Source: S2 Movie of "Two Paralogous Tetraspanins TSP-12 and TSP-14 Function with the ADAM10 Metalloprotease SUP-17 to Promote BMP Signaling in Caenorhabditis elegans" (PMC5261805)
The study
The authors work in the nematode C. elegans on two related tetraspanins (small proteins with four membrane-spanning segments), TSP-12 and TSP-14, and on the ADAM10-type metalloprotease SUP-17. Using deletion mutants and tagged proteins, they ask what these proteins do in BMP signalling and in development.

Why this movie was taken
It is part of the description of animals lacking both tetraspanins. Two tsp-12(ok239); tsp-14(jj95) embryos are filmed in one field; both genes carry deletions, and the mothers were homozygous for both, so they could not supply either normal gene product. A companion movie, S1, films a tsp-12(ok239) single mutant embryo. Imaging is DIC (transmitted light, grey, no fluorescent marker). The stated rate is one frame per minute, 800 frames; the printed clock reads 0 min on the first frame and 798 min on the last usable one. About half the frames seem to be repeats, so the effective interval may be longer. Single panel; no scale bar is seen, and the embryos' orientation is not stated.

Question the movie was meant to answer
How does embryonic development proceed when both tetraspanins are missing?

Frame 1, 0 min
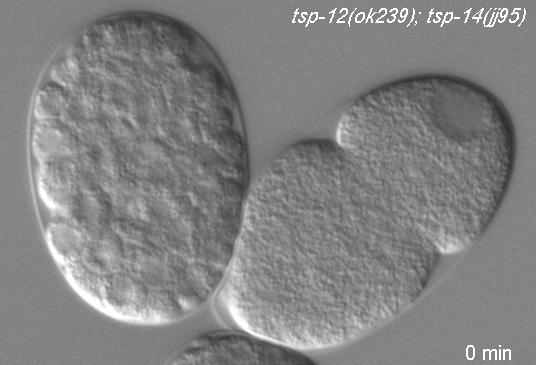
Two *C. elegans* embryos are developing inside eggshells without maternal or zygotic TSP-12 and TSP-14. Tetraspanins organise partner proteins within membranes. ADAM10 proteases such as SUP-17 cut surface proteins, and in other work this includes Notch receptors, which mediate early cell-fate inductions. Worm BMP signalling is best known for controlling body size after hatching, so an embryonic failure here could point to a different role for these tetraspanins. Normally, a polarised zygote divides into founder cells, their descendants move inward at gastrulation, and the epidermis then encloses and elongates the embryo.

The two embryos sample different stages. The younger is still one cell: granular cytoplasm runs unbroken through a deep cortical constriction, and a smooth, granule-free pronucleus sits near one pole. This is most likely pseudocleavage, a transient actomyosin contraction that accompanies polarisation, rather than cytokinesis, because no spindle is evident and no membrane crosses the cell. I cannot tell whether the pronucleus is maternal or paternal.

The older embryo has already cleaved into many small cells, some bulging at its surface with smooth nuclei, and is probably near gastrulation. Its mother's lack of both tetraspanins therefore did not prevent repeated division. Whether its fates and tissues are correct remains open.

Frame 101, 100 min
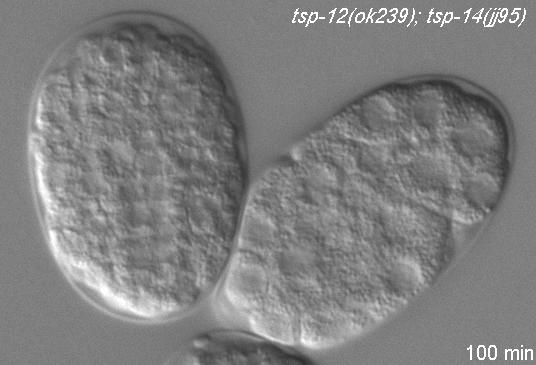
The younger embryo starts its early lineage without either tetraspanin. The deep constriction relaxes within 4 min, while the pronucleus leaves its pole and two pronuclei lie pressed together near the centre. This confirms pseudocleavage: polarising cortical contractions die away before the pronuclei centre. Their outlines fade by 6 min as the nuclear envelopes break down. By 10 min a true cleavage has made two unequal cells, near where the earlier constriction had been. The larger cell divides first, by 24 min, and the smaller by 28, leaving four cells. That order and size difference identify AB and P1, so polarity was established. The first pronucleus lay at the P1 end, so it was posterior and probably paternal. A tsp-12 single mutant in the companion movie also goes from paired pronuclei to two and then four cells within about 30 min, so this pace is ordinary.

Further cleavages yield many smaller cells by 100 min. In wild type, P2 signals to ABp through the Notch receptor GLP-1 at the four-cell stage; DIC cannot show whether that induction worked here.

The older embryo's cells become smaller and its surface smoother as it draws back from the shell at one pole. A faint axial column may be gut primordium, but elongation has not begun.

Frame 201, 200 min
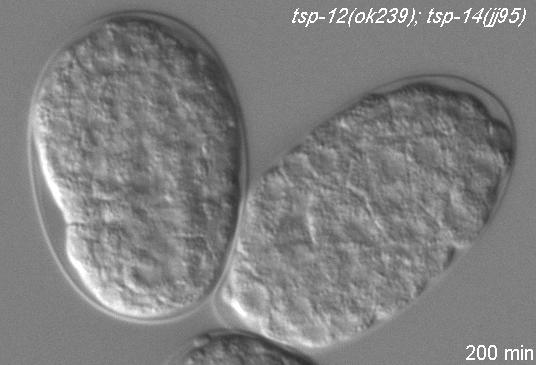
The older embryo now begins to change from an ovoid into a worm-like body. A shallow notch at one flank, discernible by about 116–132 min, persists and deepens until the surface stands clear of the shell by 200 min, with a rounded lobe beyond it. This resembles the bean stage, and the notched flank is probably ventral and the lobe the future tail. In wild type, epidermal cells first seal the ventral side, then actomyosin contraction squeezes the embryo longer. The smoother flank fits an epidermal covering, but DIC does not show whether it is sealed, and a local bulge from incomplete enclosure remains possible. The embryo has not yet lengthened appreciably. Its axial column, clearest around 116–132 min, supports the gut reading.

The younger embryo keeps cleaving into smaller cells, and distinct internal boundaries appear from about 168 min. It is probably gastrulating, though I cannot follow individual ingressions. Neither embryo has arrested, so losing both tetraspanins still permits division and the start of body shaping.

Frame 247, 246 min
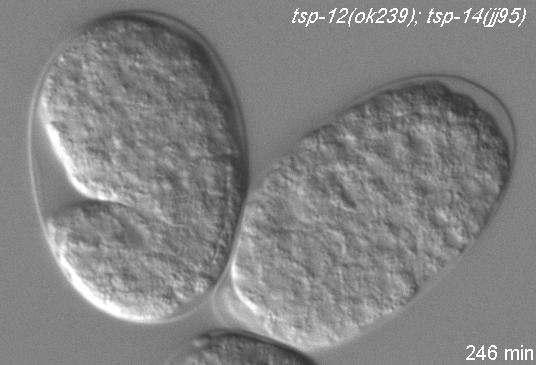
The older embryo enters elongation: its body bends into a comma and then approaches the 1.5-fold shape, with the presumed tail folding ventrally because the shell leaves no room to lengthen straight. The notch changes little until about 216 min, then cuts inward rapidly, and by 246 min it is a deep cleft with the tail lobe reaching back to the shell. In wild type, actomyosin contraction, strongest in the lateral epidermis, is transmitted through junctions and circumferential actin bundles to squeeze the embryo longer. The same machinery probably acts here, though DIC shows only the shape change.

No cells spill from the smooth ventral edge as the body bends, which weakens my earlier alternative of a bulge from incomplete enclosure. Small gaps out of focus remain possible.

The younger embryo becomes finer-grained with a smoother outline, consistent with further division and internalisation, but it has no notch. Early elongation therefore does not strictly require either tetraspanin.

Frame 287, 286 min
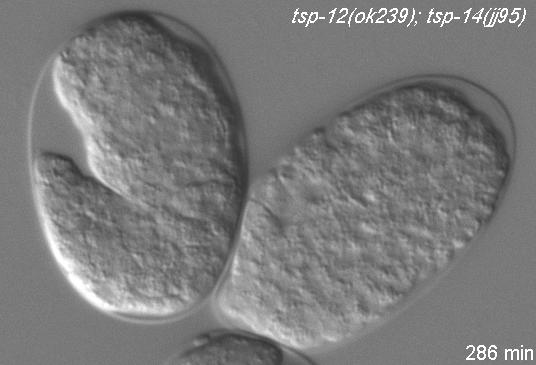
The older embryo begins to move while it is still only about 1.5-fold long. Until about 254 min successive frames change gently, as slow growth would; from 256 to 262 min the body starts to shift abruptly between frames and keeps doing so. Body-wall muscle has probably started to twitch. In wild type muscle activity begins after about 1.7- to 1.8-fold [PMC11189629], and the companion tsp-12 single mutant is nearly two-fold when comparable jumps begin. This body is therefore probably short for its muscle age, so the lag arises while epidermal actomyosin is still the main driver.

The tail continues headward along the ventral side. Its end turns up against the shell from about 266 min and becomes a narrower tip by 280 to 286, partly from growth and partly because the moving body brings it into focus. The anterior body thins, leaving more space beside it, which fits circumferential squeezing. The ventral outline becomes wavy yet stays continuous, without leaking cells, further supporting a sealed epidermis.

The younger embryo remains ovoid. Small bulges and shallow indentations appear along its flanks, probably from late gastrulation or epidermal rearrangement, but they do not yet form a bean-stage notch.

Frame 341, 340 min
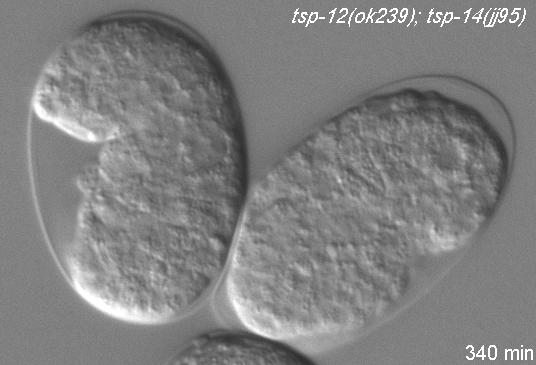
The older embryo loses its neat fold by bending and rolling, without clearly reaching two-fold. Its tail becomes a thin wedge against the shell by 312 min, then goes in and out of view: it is gone at 330, back at 332 to 334, and gone again from 336 to 340. Meanwhile the anterior end bends into an overhanging lobe. Reversals this fast are not growth or shortening; they continue the muscle movement that began near 256 min.

The ventral margin between the lobes changes with the tail. It is fairly smooth while the tail is in view and shows small rounded bulges when the tail leaves, at 330 and 336 to 340 min. An oblique view of surface cells as the body rolls therefore explains the bulges best. A weak ventral seam strained by contraction remains possible, because contraction loads the epidermis; bulges that persist or spread would support rupture.

The younger embryo starts body shaping. A flank indentation, faint by 304 to 312 min, deepens to leave a rounded lobe at one end by 340 min. This resembles the older embryo's bean-stage notch, so this embryo too starts morphogenesis without either tetraspanin. The companion tsp-12 embryo, whose early cleavages keep the same pace, already has a deep comma cleft at 340 min.

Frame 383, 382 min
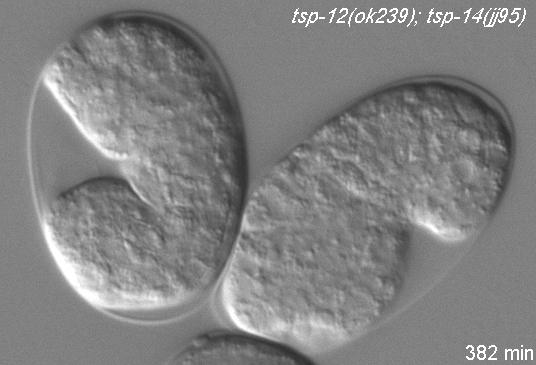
The older embryo is bending and rolling inside its shell, probably through muscle twitching, but is not clearly getting longer. A slender tail tip lies beside the shell at 354–360 min, is gone at 368, returns hooked at 376 and is gone again at 382, when a broad, smooth posterior lobe lies folded against the anterior body. Such reversals within minutes are too fast for growth. The ragged ventral bulges have neither persisted nor spread, which favours an oblique view over rupture.

The body remains thick and near two-fold at most, about 140 min after its comma stage. The companion tsp-12 single mutant goes from comma to beyond three-fold in roughly 100 min, so elongation here is probably slowed or stalled. Weak epidermal squeezing or poor force transmission between muscle and epidermis could cause this, but foreshortening could hide length.

The younger embryo deepens its notch to a comma, its tail lobe smooth-edged. It is late: the companion reaches a similar cleft near 335 to 340 min, whereas this embryo needs until about 370 to 382, although both made their first cleavages at the same pace. Early elongation therefore starts but is probably slow before muscle takes part, although one companion embryo is a thin control.

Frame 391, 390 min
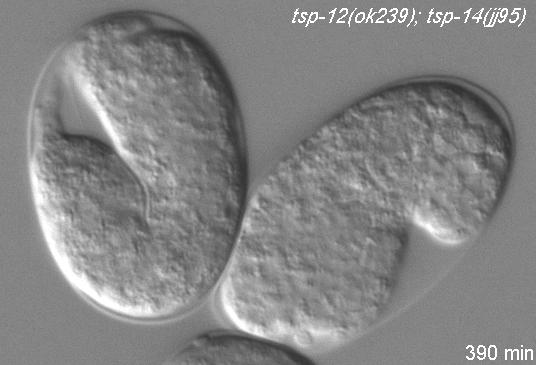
The older embryo keeps shifting inside its shell, probably through muscle twitches that bend and roll a body now folded more tightly. Its largest movement comes within two minutes of 382 min: the posterior lobe slides headward and presses against the anterior body, and the line between their surfaces deepens. Afterwards this contact blurs at 388 min and sharpens again at 390, while a thin extension of the posterior lobe shows faintly along the shell. Such a reversal fits movement through the focal plane better than steady growth.

A new furrow at the anterior pole sets off a small piece of tissue beside the shell. It may be the tail tip reaching around the head, or the head itself bent. If it is tail, my "two-fold at most" estimate was too low, so the stall is less certain. Both facing surfaces stay smooth, which again argues against rupture.

The younger embryo stays near the comma stage, its ventral cleft and tail lobe barely changed; eight minutes is too short to say whether its lag is growing. It does not yet jump between frames, so muscle is probably not yet active.

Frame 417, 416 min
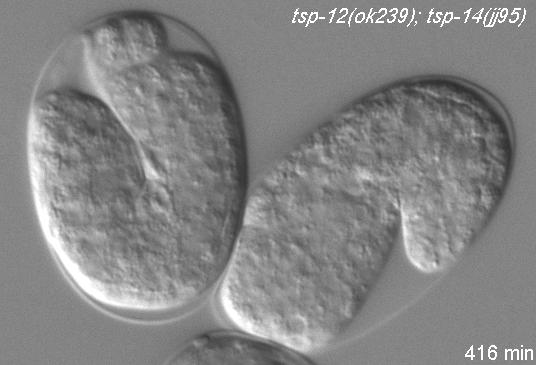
Both embryos now move, and neither lengthens clearly through it. In the older embryo the small anterior piece becomes a rounded, bumpy lobe that repeatedly leaves and re-enters view: it blurs at 396, during an abrupt shift at 404 to 406 and again at 410, and is sharp behind a narrow neck at 408 and from 412 to 416 min. Its ventral margin runs smoothly into the anterior body, so I now favour head tissue over the tail tip. The reversals point to a bending head; a weak head epidermis bulging under contraction is possible too.

The posterior lobe jumps headward at 404 and partly slips back within ten minutes. Small rounded profiles appear at the base of the fold and persist; they could be loose ventral cells or compressed tissue, so rupture is possible again.

The younger embryo is between comma and about 1.5-fold when it too begins to shift abruptly, from about 404 to 408 min. Its tail pulls back by 408 to 412 and reaches forward by 414, so the last advance is mostly bending or rolling. Movement starts only about 20 min later than in the companion tsp-12 embryo, which is nearly two-fold at that point. Muscle activity is thus close to schedule while body length lags.

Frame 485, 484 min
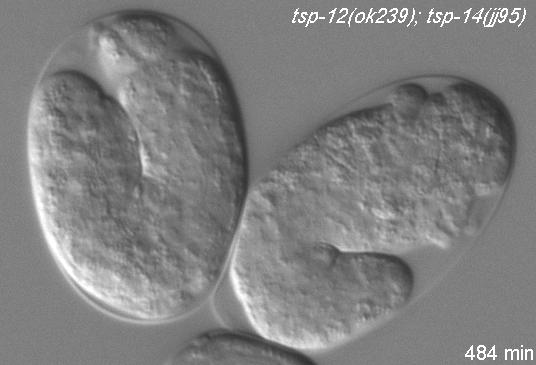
The younger embryo bends and rolls in its shell, as the older one did. Its tail is short at 420 min, long and narrow at 424 to 428, blurred at 432 and sharp again at 436; from 440 it blurs and recedes, leaving a blunt end by 456 to 460. Such reversals continue the muscle movement that began near 404 min. By 472 min the opposite, presumed anterior end indents, and by 484 it has folded into a smooth lobe against the ventral side, which fits a further part of the body turning into focus. However, a rounded profile now sits on the presumed dorsal surface, and the blunt end's margin is ragged, so displaced cells or a torn epidermis remain possible. By 450 to 470 min the companion tsp-12 embryo is a slender, tightly folded worm, which this embryo is not.

The older embryo hardly lengthens. Its head lobe leaves the plane briefly at about 424, 434 and 476 min and returns each time, so it is a bending part of the body rather than a static bulge. It stays thick about 240 min after comma stage, which strengthens the case for stalled elongation. The rounded profiles at its fold become indistinct, weakening the case for rupture there.

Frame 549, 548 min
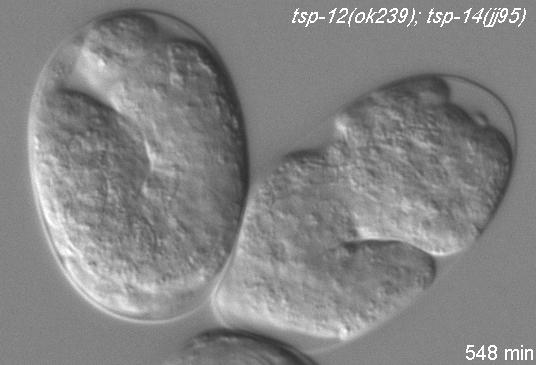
The younger embryo now deforms instead of elongating: its blunt end swells into a broad lobe set off from the rest of the body. The rounded profile on the presumed dorsal surface flattens at about 496 min, stands up again at 506 to 512, then merges into the swelling. A step forms beside it from 516 and deepens opposite the ventral cleft, pinching the body. The blunt end begins to draw back from the shell pole by 506 and leaves a clear space, furrows and small bulges by 548.

The returning profile shows that movement contributes, but the pinch builds over half an hour, more slowly than twitching. A weak or retracting epidermis letting internal tissue bulge is one explanation; a slow roll or bend is another. A tiny round body appears at the surface of the blunt end between 544 and 548 min; it could be a shed cell or a bleb. The blunt end resembles the older embryo's head lobe, so my head-tail assignment after 472 min is uncertain.

The older embryo's head lobe leaves the plane and returns at about 504, 534 and 546, and its posterior lobe slips back slightly by 548, but it remains thick about 300 min after comma stage. Both embryos now seem to fail during elongation.

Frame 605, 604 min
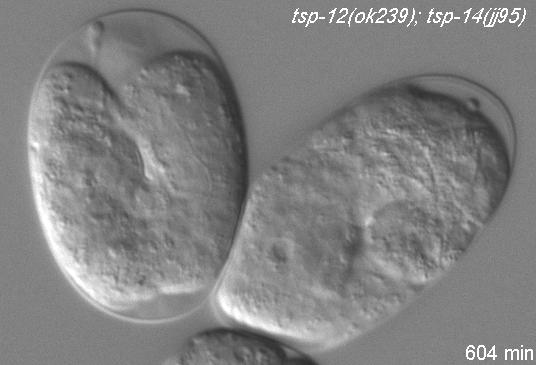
The younger embryo loses its pinched shape. The presumed dorsal step softens from 556 min and is gone by 576, while the bulges at the blunt end merge into a smoother outline. Rolling or bending now explains the pinch better than a retracting epidermis. The ventral cleft stays sharp until 584, then its tail-side edge vanishes between 584 and 596, leaving a rounded mass there by 604; the tail probably rolled out of focus, though internal tissue could be bulging into the fold. Fine lines through the blunt half from about 564 suggest organised tissue, perhaps gut or pharynx, or muscle. The embryo does not lengthen visibly, and since about 535 min it changes less between frames than it did when movement began, so its contractions may be weak or the body tightly held.

The older embryo repeatedly moves its head lobe: it blurs and withdraws at 568, returns by 576, and leaves the plane again at 604, as the far pole clears the shell. Such reversals favour muscle-driven movement over a fixed bulge. Its body is still thick about 360 min after comma stage, so movement persists while elongation appears stalled.

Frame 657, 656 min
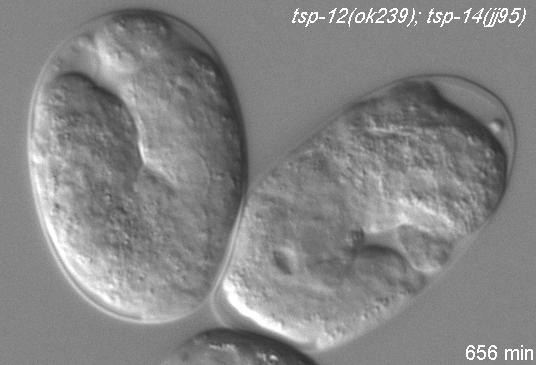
The younger embryo reopens its ventral fold without lengthening. The rounded mass there keeps much of its size until about 620 min, becomes smaller and more sharply bounded by 630 to 640, and between 648 and 656 shrinks to a small lobe against the shell as a space opens beside a smooth, curved body surface. A tail or bent flank turning through the focal plane fits this better than spilled internal tissue, though a small herniation remains possible. Fine parallel lines on the opposite side, clear from about 634, again suggest organised tissue, perhaps muscle or a gut lumen. In the other half, a persistent round profile sharpens; it may be a vacuole or dying cell.

The older embryo brings its head lobe back by 612 min and keeps it in view. At its far pole a separate band of tissue fills the space beside the shell, sharply set off from the body at 624 to 640 and blended with it by 648 to 656, probably another bend of the body turning through the plane. Both bodies remain thick, about 410 and 270 min after their comma stages, whereas the companion tsp-12 embryo is a slender, folded worm by 600 to 650 min. The elongation failure now looks sustained rather than a delay.

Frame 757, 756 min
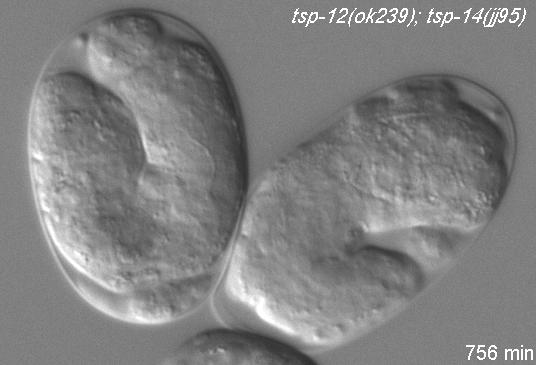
The older embryo keeps its thick, folded body, and the band of tissue at its far pole separates again. By 664 to 672 min a smooth, curved boundary sets it off against the shell; the boundary blurs and sharpens more than once, is clear at 714 to 724, and the band is granular and in focus at 740 to 756. A body segment or tail turning into the plane fits best, so some length may have been hidden from me, although bulging tissue beneath a torn epidermis is possible. The head lobe gains a clearer neck but leaves the plane at 690 and 736 and returns within minutes, so the embryo is still moving. It is about 510 min past comma; the companion tsp-12 embryo needs about 430 min from comma to the end of its own movie, where hatching is due, so this embryo is probably overdue.

The younger embryo loses its round profile by 688, perhaps as it turns out of plane. The lobe in its ventral fold disappears, leaving a nearly clear space at 688, then tissue returns from 696 and is sharp by 704; at 736 the fold gapes briefly as the body jumps. This again favours movement over herniation. Low bumps spread along its opposite flank, possibly from uneven epidermis. Neither embryo visibly resumes elongation.

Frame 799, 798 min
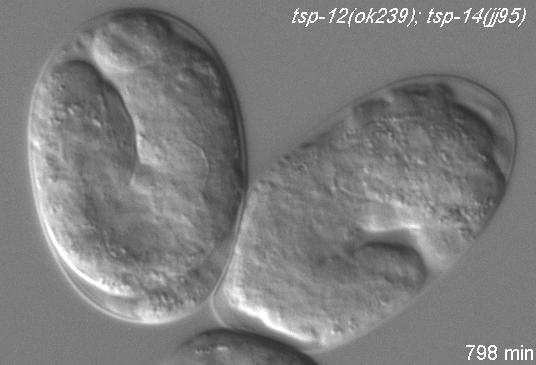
Neither embryo hatches or resumes visible elongation by the end, but both still move, so this is a failure of body shaping in living tissue.

In the older embryo, the band at the far pole is sharply bounded at 764 min, filled by coarse granular tissue at one side at 768, bounded again from 772 to 780, and largely merged with the main body from 788 to 798, leaving a cleft on one side only. The returning boundary favours a bent segment turning in the plane, possibly one containing granular gut, but displaced gut beneath a weak epidermis is not excluded. About 550 min past comma, this embryo is overdue to hatch.

The younger embryo shifts briefly at 776 and reverses by 784, while a lobe in its ventral fold vanishes, returns rounded, then blends into its surroundings. This favours muscle-driven movement. The companion tsp-12 embryo is a long, mobile worm at 740 to 768 min, and its development is stated to take about 13 hours, so this embryo has only just reached hatching age. Its thick body is stronger evidence than its not hatching.

Early development therefore proceeds without both tetraspanins, while later morphogenesis fails. Altered SUP-17–Notch signalling or weak epidermal mechanics could explain this; DIC cannot distinguish them.

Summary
Two embryos lacking maternal and zygotic TSP-12 and TSP-14 build a multicellular body but do not complete its shaping. In the younger, pronuclei meet at 4 min, an unequal division follows by 10, four cells are present by 28 and many small ones by 100. It was probably gastrulating around 200, though I could not follow single ingressions. The older begins with many cells.

In wild type, epidermal actomyosin then squeezes the embryo longer, and muscle joins in after about 1.7- to 1.8-fold [PMC11189629]. The older embryo bends to a comma and nears 1.5-fold by 246 min; the younger reaches comma by about 370 to 382 and about 1.5-fold by 416. Abrupt movement, probably muscle twitching, starts at about 256 min in the older and 404 to 408 in the younger, while each is only about 1.5-fold or less. Both then stay thick and folded until 798 min while lobes shift, vanish and return within minutes. Folding and rolling hide some length, so the exact stage of arrest is uncertain, and rupture was neither shown nor excluded.

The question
Without both tetraspanins, early cleavage keeps an ordinary pace and morphogenesis begins, but elongation is slow and then stalls, apparently at about 1.5- to two-fold, and neither embryo hatches. The companion tsp-12 single mutant makes its early cleavages equally fast, reaches comma near 335 to 340 min, about 35 min before the younger embryo, starts jumping near 384 when almost two-fold, and is a slender, folded worm by 450 to 470. The 0 to 100 min frames show cleavage, 286 and 390 show early elongation, and 604 and 798 show sustained failure. The older embryo is about 550 min past comma and overdue; the younger has just reached hatching age.

The movie answers the question for two embryos. Later work reports fully penetrant maternal-effect lethality in the double null and no overt defect in either single mutant [PMC8827444]; this movie alone cannot show either. Unlabelled DIC leaves cell fates and cause open: altered SUP-17–Notch signalling and weak epidermal mechanics both remain possible.

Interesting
1. Muscle appears to start nearly on schedule in bodies that are already too short. Movement begins at about 1.5-fold or less, against almost two-fold in the companion, and persists to 798 min. Paralysed mutants arrest at two-fold [PMC3419604], so complete muscle failure is unlikely, and the first lag falls in the epidermal phase; weak actomyosin squeezing, mis-specified epidermis or later poor muscle–epidermis coupling could contribute. Moderately sure, with one companion embryo. Test with epidermal myosin, junction, muscle and hemidesmosome markers and fast imaging.

2. Both embryos form rounded or bumpy lobes at one end, the presumed head in the older (416 and 798 min; 548 in the younger). In the older the lobe repeatedly leaves the plane and returns, so bending explains much of it; weak head epidermis or wrongly patterned anterior tissue, as when early GLP-1/Notch induction fails, remains possible. Low confidence. Test with a junction marker such as AJM-1, pharynx and lineage markers, and SUP-17 or GLP-1 mutants for comparison.

3. A small round body first shows at the younger embryo's blunt end at about 544 to 548 min and stays in the space beside the shell for most of the rest of the movie. Its late appearance fits an extruded cell or bleb better than a polar body, although rolling could have revealed one. Low confidence. Test by lineage tracing with a histone marker and in cell-death mutants.

